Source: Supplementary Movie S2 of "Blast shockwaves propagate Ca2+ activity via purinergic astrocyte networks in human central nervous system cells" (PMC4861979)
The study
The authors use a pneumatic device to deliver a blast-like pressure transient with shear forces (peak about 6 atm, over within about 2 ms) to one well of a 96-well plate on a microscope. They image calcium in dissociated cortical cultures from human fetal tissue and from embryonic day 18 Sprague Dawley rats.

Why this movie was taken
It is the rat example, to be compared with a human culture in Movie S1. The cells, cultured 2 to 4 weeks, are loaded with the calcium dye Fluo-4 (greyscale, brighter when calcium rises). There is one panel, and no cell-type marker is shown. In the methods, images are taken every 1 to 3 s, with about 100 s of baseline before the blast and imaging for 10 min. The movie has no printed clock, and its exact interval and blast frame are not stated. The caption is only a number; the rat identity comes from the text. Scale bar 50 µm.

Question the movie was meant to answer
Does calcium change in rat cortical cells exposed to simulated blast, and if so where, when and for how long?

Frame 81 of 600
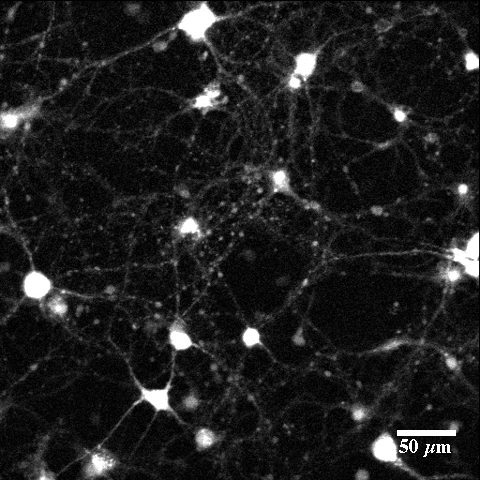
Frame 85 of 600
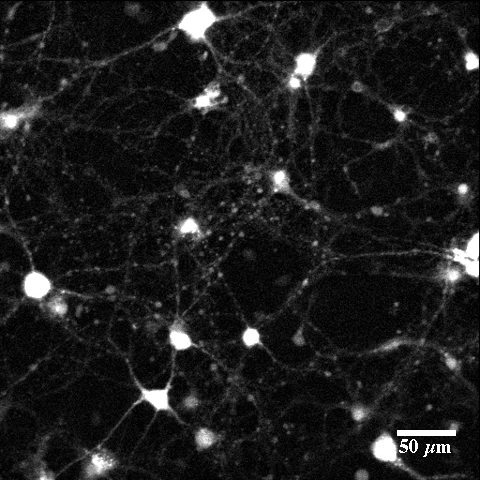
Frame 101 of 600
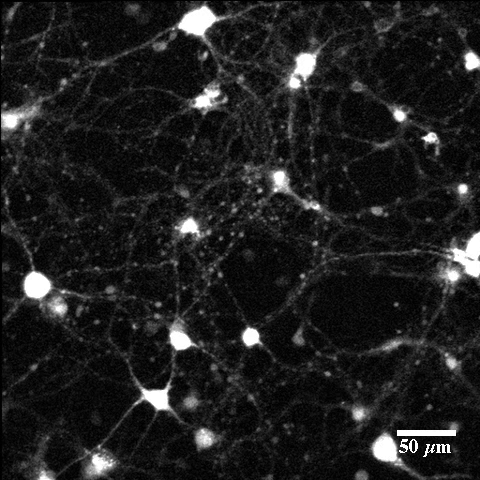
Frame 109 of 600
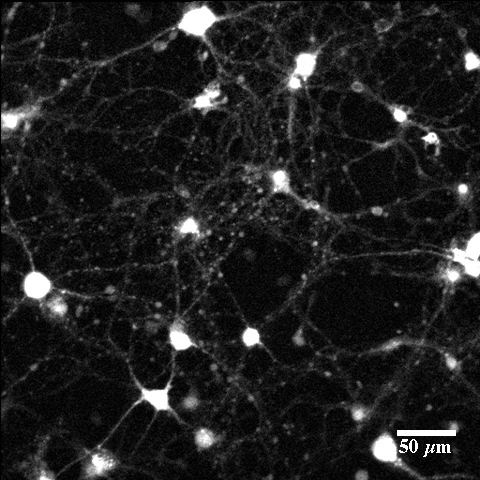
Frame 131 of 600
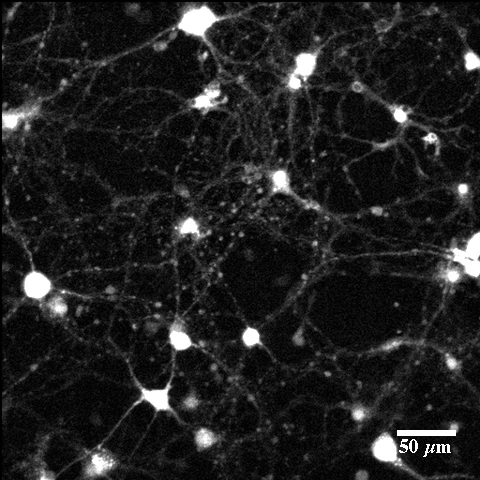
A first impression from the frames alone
Calcium starts at three separate sites in a small cell and thin processes, within one quadrant, in the frame of the jolt. Seen: by frame 101 these three sites are brighter while large somata and most of the field are not. According to the notes the rise falls in the same frame as a one-frame jolt at frame 100. Inference: a messenger travelling at the observed 4-6 µm per frame could not link the sites within one frame, so they were probably triggered independently by the stimulus. The sparse pattern suggests that only certain thin, curved or poorly attached structures pass a mechanical threshold, or that shear was strongest in this quadrant. Large saturated somata could hide responses.

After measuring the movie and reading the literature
Blast starts calcium at three separate neurite spots
In one rat brain-cell culture hit by a simulated blast, calcium rose at three separate spots on or beside thin cell processes, 70-120 µm apart, in the very frame of the jolt, and in the clearest case it then crept over about six seconds into the neighbouring cell body.

What was not tested comes first. There is one rat movie, one blast, no sham, no marker and no drug, so the cause and the cell type are inferred.

The observation itself holds. Loose cells are displaced in frame 100 only. Calcium rises in the same frame at three places: a small hooked body beside a branched cell, a piece of process near the central cell, and a stretch of fibre. About a quarter to a third of the early rise is present in frame 100 and most by frame 101. Across 403 structured, unsaturated tiles only 13 respond at frames 101-103; 12 lie in these three sites and one is a drifting particle. The same detector finds nothing in frames 41-99.

The sites lie 70-120 µm apart. Spread measured here is about 4 µm/s, far too slow to connect them between images one second apart. Independent local triggering by the blast is the best inference, about 70%. A fast electrical event remains possible.

What follows is less certain. From the hook, the rise moves along the process and reaches the branched cell's body around frame 107. Near the other two sites the soma rims also rise, but by only 11-12%, against 10% in a soma beside no site; the central soma's edge starts early. At the end of the recording, without a known blast, the branched and central somata rise again, with unrelated ones. Thus process-to-soma filling is convincing in one of three cases and suggestive in two.

The proposed causes are not supported. Displacement at the jolt does not predict response: the process hardly moved, and a clearly moved cell did not respond at its rim. Three sites in one quadrant is weak evidence, since that quadrant holds the most structure. Saturation is 1.3% of the field; rims are quiet at onset but clipped interiors cannot be read.

The paper already states that rat responses are focal, transient and minimally propagating, citing this movie, and leaves the initiating mechanism open. Its figures on blast show human fields or rat averages. The group's 2012 paper suggested fine processes as weak points, and rat astrocytes under fast shear begin calcium at the strained edge and fill inward. What remains new is narrow: the origins in this field lie on or beside processes and start together. Faster, unsaturated imaging with sham wells, repeated pulses and cell markers would decide whether that is the rule.

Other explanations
1. Jolt motion or refocus: 5%. For: objects move, small band shifts persist, two dots appear and stay. Against: the three sites decay over tens of seconds, extend into adjacent branches, and most structured tiles do not change.
2. One diffusing messenger linking all three: 5%. Against: needs >70-120 µm/s; measured about 4 µm/s; no signal in most structure between.
3. Fast electrical or synaptic event lighting three sites: 15%. For: invisible at 1 Hz. Against: patches local, decays differ, no such event in frames 41-99.
4. Glial bodies or fragments on or beside neurites: compatible with independent triggering, about 35%. For: the paper attributes the rat response to astrocytes, the hook is compact. Against: rise follows the process shape at the other two sites. No marker decides.
5. Membrane tear versus channel: cannot tell. Rare calcein-labelled cells, no more frequent with shear, in human cells with this device.
6. Later soma rises are ordinary slow drift or spontaneous activity: 35% for the two small ones, 10% for the branched cell. For: late rise at 581-600. Against: timing after the blast and order along the path.

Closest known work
Nearest opened: PMC5864927: rat astrocytes under a 2 ms-rise shear pulse start calcium at the upstream strained edge and fill inward over seconds. Left as new: separate patches on or beside processes in a mixed cortical network under a blast-like pulse, in one movie.
PMC3387147 (opened): same device, human cells; shear needed; proposes a small population of originators and vulnerable fine processes, not imaged.
PMC4569744 (opened): enteric neurites more sensitive to deformation than somata; fast spikes invade somata; local probe.
PMC7928400 (opened): laser shockwave calcium in cortical neurons; no neurite origin in the passages read.
PMC13162088 (opened): per-cell responses to pressure transients; no subcellular origin in the passages read.
PMC4377573 (abstract only): somata and neurites differ mechanically.

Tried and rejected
Further simultaneous sites: (312,40) drifting particle; (324,155), (206,140) start later and persist. Displacement as predictor: no consistent relation. Saturation hiding a common soma response: 0 of 19 rims above z 2.7 at onset, although the same measure detects the branched soma later; interiors untestable. Frame blending: loose cells in frame 100 sit where neither neighbour has them. My first draft claimed three of three somata filled from their neurites; the late rise and the unconnected fourth soma do not allow that. Literature searches for neurite-first calcium in blasted cortical cells gave no match.

